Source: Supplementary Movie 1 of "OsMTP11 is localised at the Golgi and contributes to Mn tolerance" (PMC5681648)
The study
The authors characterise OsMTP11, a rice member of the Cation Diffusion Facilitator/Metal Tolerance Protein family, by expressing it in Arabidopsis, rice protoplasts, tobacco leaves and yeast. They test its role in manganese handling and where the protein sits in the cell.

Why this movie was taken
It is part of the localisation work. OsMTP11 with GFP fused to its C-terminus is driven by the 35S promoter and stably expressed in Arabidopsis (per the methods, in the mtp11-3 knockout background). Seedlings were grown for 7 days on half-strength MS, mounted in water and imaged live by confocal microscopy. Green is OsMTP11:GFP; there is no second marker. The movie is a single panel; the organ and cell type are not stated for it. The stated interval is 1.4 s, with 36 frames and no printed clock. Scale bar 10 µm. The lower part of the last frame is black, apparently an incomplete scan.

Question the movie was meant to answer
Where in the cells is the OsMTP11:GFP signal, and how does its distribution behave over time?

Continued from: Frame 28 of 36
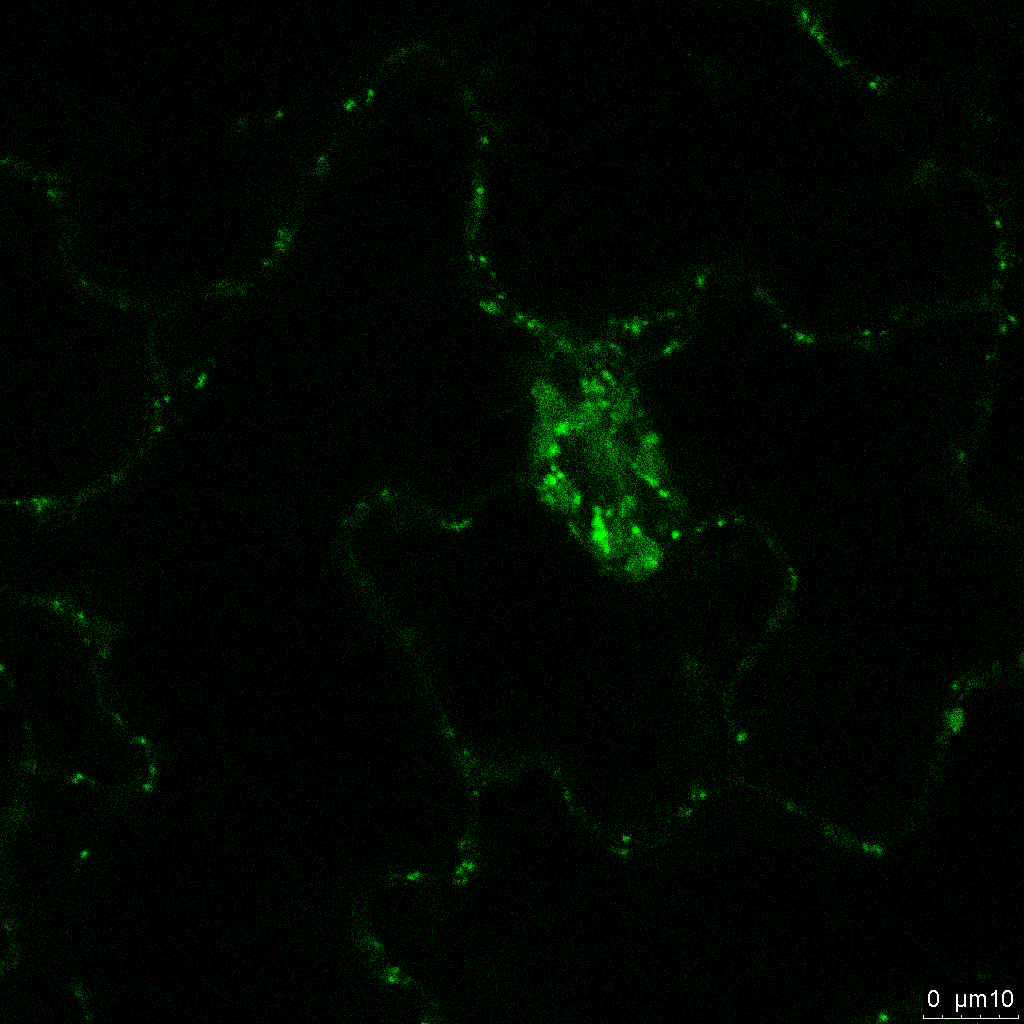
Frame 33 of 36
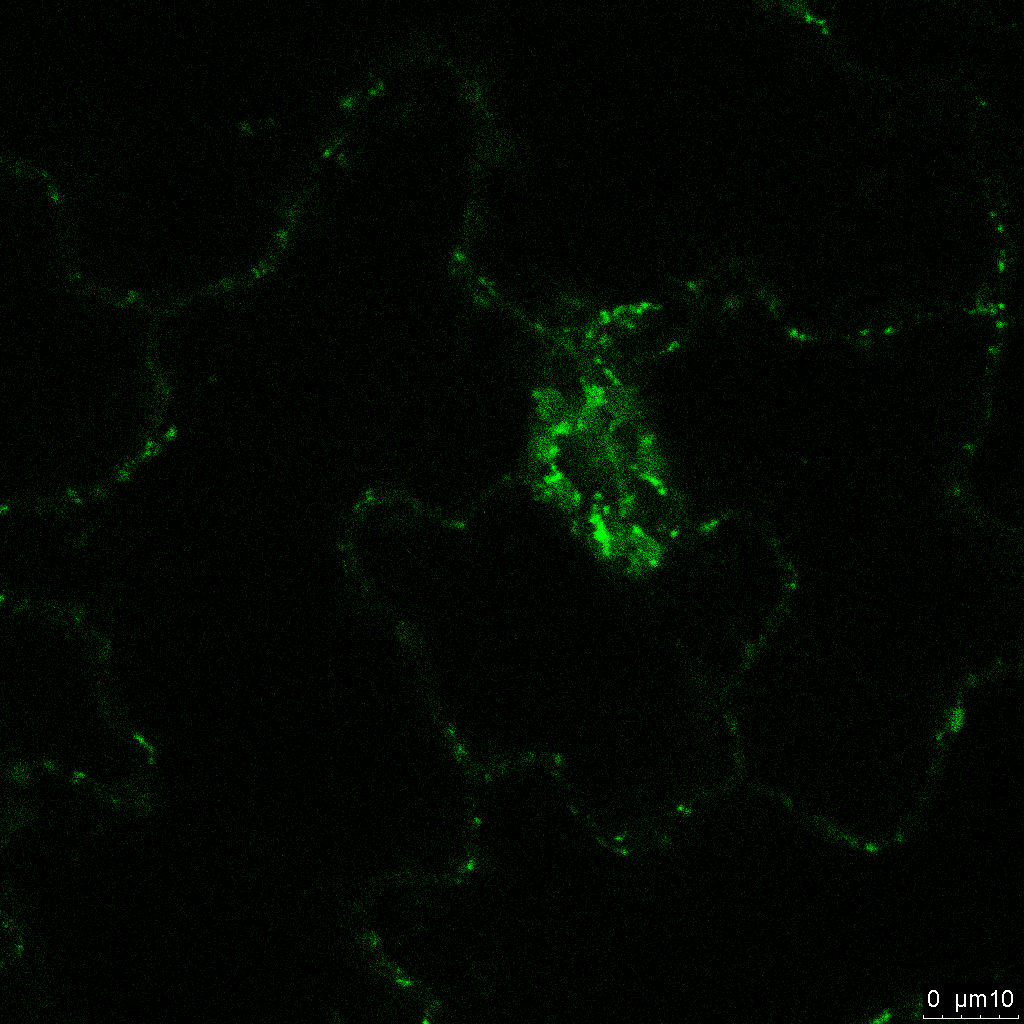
The pavement cell above the guard cells now sends the long-parked group from its wall bend past one guard-cell end as a convoy. Over 7 s the file leaving the bend bunches at the guard-cell end, spreads across it, then emerges on the far side as a file about 6–7 µm long, a few micrometres off the wall. Its centre advanced about 11 µm, averaging roughly 1.6 µm/s, and slowed in the last interval. The bend empties as the convoy passes, so most of it is probably the same bodies, although some may have changed depth. The cluster that had built on the far side was down to a single body before the convoy reached it. A shared path and direction fit myosin-driven streaming and show that a prolonged pause can end in group transport.

In the lobed cell below the guard cells, bodies appear along an oblique interior path for a few seconds and are gone at the end, probably traffic on a transvacuolar strand. A short file beside the convoy's route stays parked throughout, as do the pair on the lobed cell's far wall and the filled oval, so neighbouring bodies are still moved selectively.

The guard cells mostly keep their pattern, and the vacuoles remain dark. This favours mobile endomembrane bodies over tonoplast but cannot separate Golgi from post-Golgi.

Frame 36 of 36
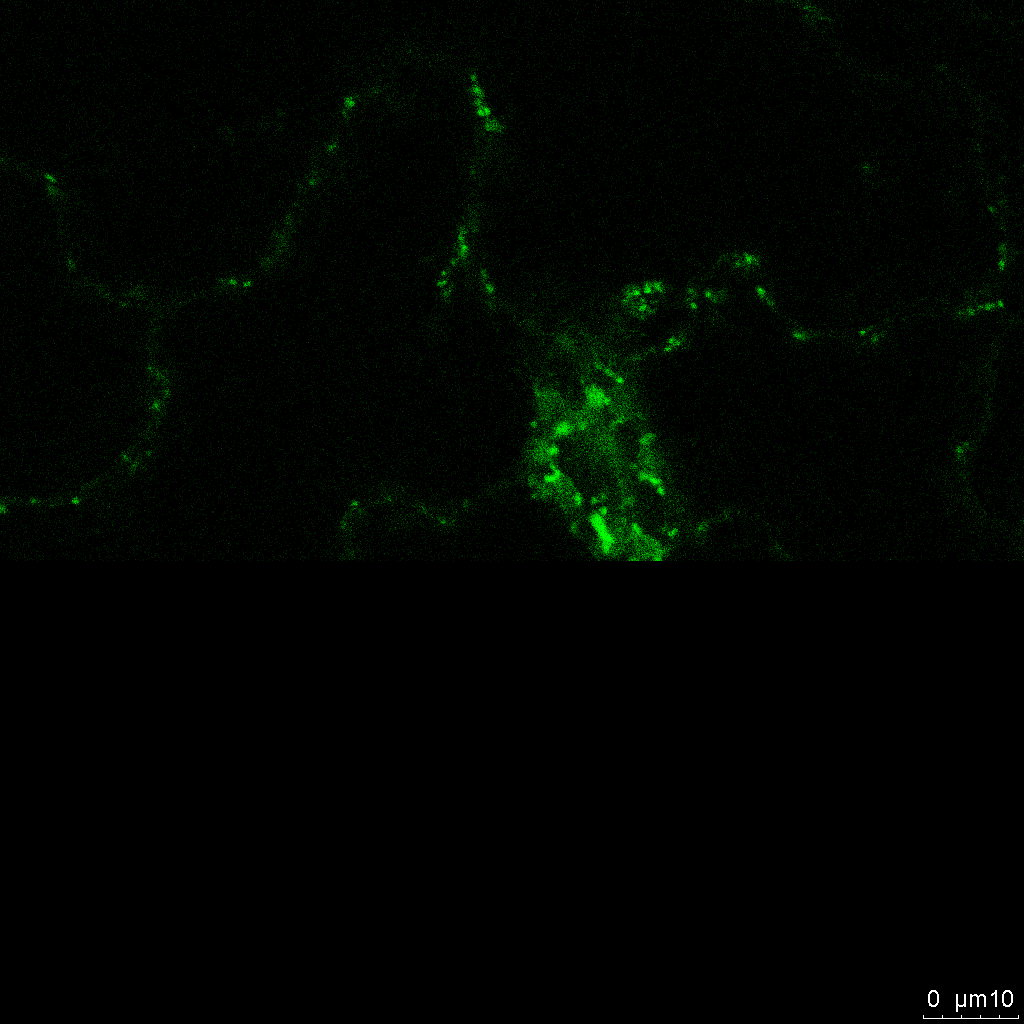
The convoy beside the guard cells has stalled and bunched: over about 4 s the pavement cell clears OsMTP11:GFP bodies from the guard-cell end, and most end in a ring-like cluster about 4 µm across, a few micrometres off the wall. The earlier loop-like cluster formed within about 2 µm of this spot some 14 s before, so something local probably holds bodies there. It could be an eddy where streams meet, or an unlabelled organelle such as a plastid that bodies crowd around. Others now sit 5–12 µm ahead; if they left the convoy's front, the fastest averaged roughly 2–3 µm/s, though some may be bodies already there. The short file beside the route stays parked.

In the large flanking cell, across the wall from the bend the convoy left, bodies gather and a file then forks off the wall into the cell. An earlier spur stood within about 3 µm of this place, which supports a strand base here. Another file assembles near the tip of this cell's upper lobe.

The guard cells keep their pattern in the part scanned. Over about 50 s, OsMTP11:GFP has remained in small, stop-and-go bodies with dark vacuoles, as expected for Golgi or post-Golgi compartments; deciding between them needs a co-marker.

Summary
Epidermal pavement cells, probably in a cotyledon or leaf, hold OsMTP11:GFP in small bodies within a thin cytoplasmic layer around a large vacuole. Throughout the 49 s, they kept moving these bodies while cell outlines stayed fixed. By 4–13 s, bodies in a large cell flanking the guard-cell pair appeared to travel along a probable transvacuolar strand and spread along its cortex at about 1 µm/s. Around 13–24 s, others crossed a corner of the same cell's vacuole along a visible thread, perhaps at 3–5 µm/s, and a dense stream crossed another cell; both fed slower files along the wall. From about 38 s, a group long parked at a wall bend left as a convoy, passed one guard-cell end at roughly 1.6 µm/s and bunched into a ring by 49 s. Neighbouring bodies stayed parked. This selective stop-and-go transport fits myosin-driven streaming on actin, known for plant Golgi, though actin was unlabelled and tracks were uncertain at 1.4 s intervals. The guard-cell pattern changed more slowly.

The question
The movie answers partly. OsMTP11:GFP lies mainly in discrete bodies about 0.5–1 µm across, in cortical cytoplasm and probably in strands. Vacuole interiors stay dark and no clear tonoplast line appears (frames 1, 7, 18, 28), although faint haze along cell edges leaves minor tonoplast or plasma-membrane signal possible. The distribution is dynamic: bodies file, gather, park and disperse (frames 4–10, 14–28, 28–36) but remain punctate. Golgi, trans-Golgi network and prevacuolar compartments all fit; separating them needs co-markers. The related AtMTP11 shows why: reported earlier in trans-Golgi network or prevacuolar compartment, it later overlapped strongly with a cis-Golgi marker (PMC10202827). Overexpression from 35S could broaden the localisation, and the movie does not test manganese transport.

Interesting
1. Bodies clustered twice, about 14 s apart, within 2 µm of one spot beside the guard cells, the second time as a ring about 4 µm across. Elsewhere, bodies rested for several seconds against a stationary, evenly filled oval 2–3 µm long, then left. Plastids or other large organelles could be obstacles or docking sites; the ring could instead be a streaming eddy. Confidence is moderate for the repeated site, low for cause. Plastid autofluorescence and z-stacks would test this.

2. A group parked for many seconds left together as a convoy, while a short file beside its route stayed put. Local actin organisation, tethering to the ER, or being carried along by a stream that other cargo drives (proposed in PMC4591342) could choose which bodies move. Confidence is high for selectivity, low for cause. Faster imaging with actin and ER markers, latrunculin treatment and myosin mutants would test it.

3. The guard cells were brighter and less mobile than pavement cells: after 21 s their pattern kept about 40% of its frame-to-frame similarity, against about 20% along pavement-cell walls. One very bright patch lasted throughout, but it is near saturation, so movement inside it would be hidden. Denser cytoplasm, slower transport or autofluorescence could contribute; both regions faded by a similar 30%. Confidence is moderate for the difference, low for cause, with only one pair seen. Untransformed controls, spectral imaging and a Golgi marker in both cell types would help.

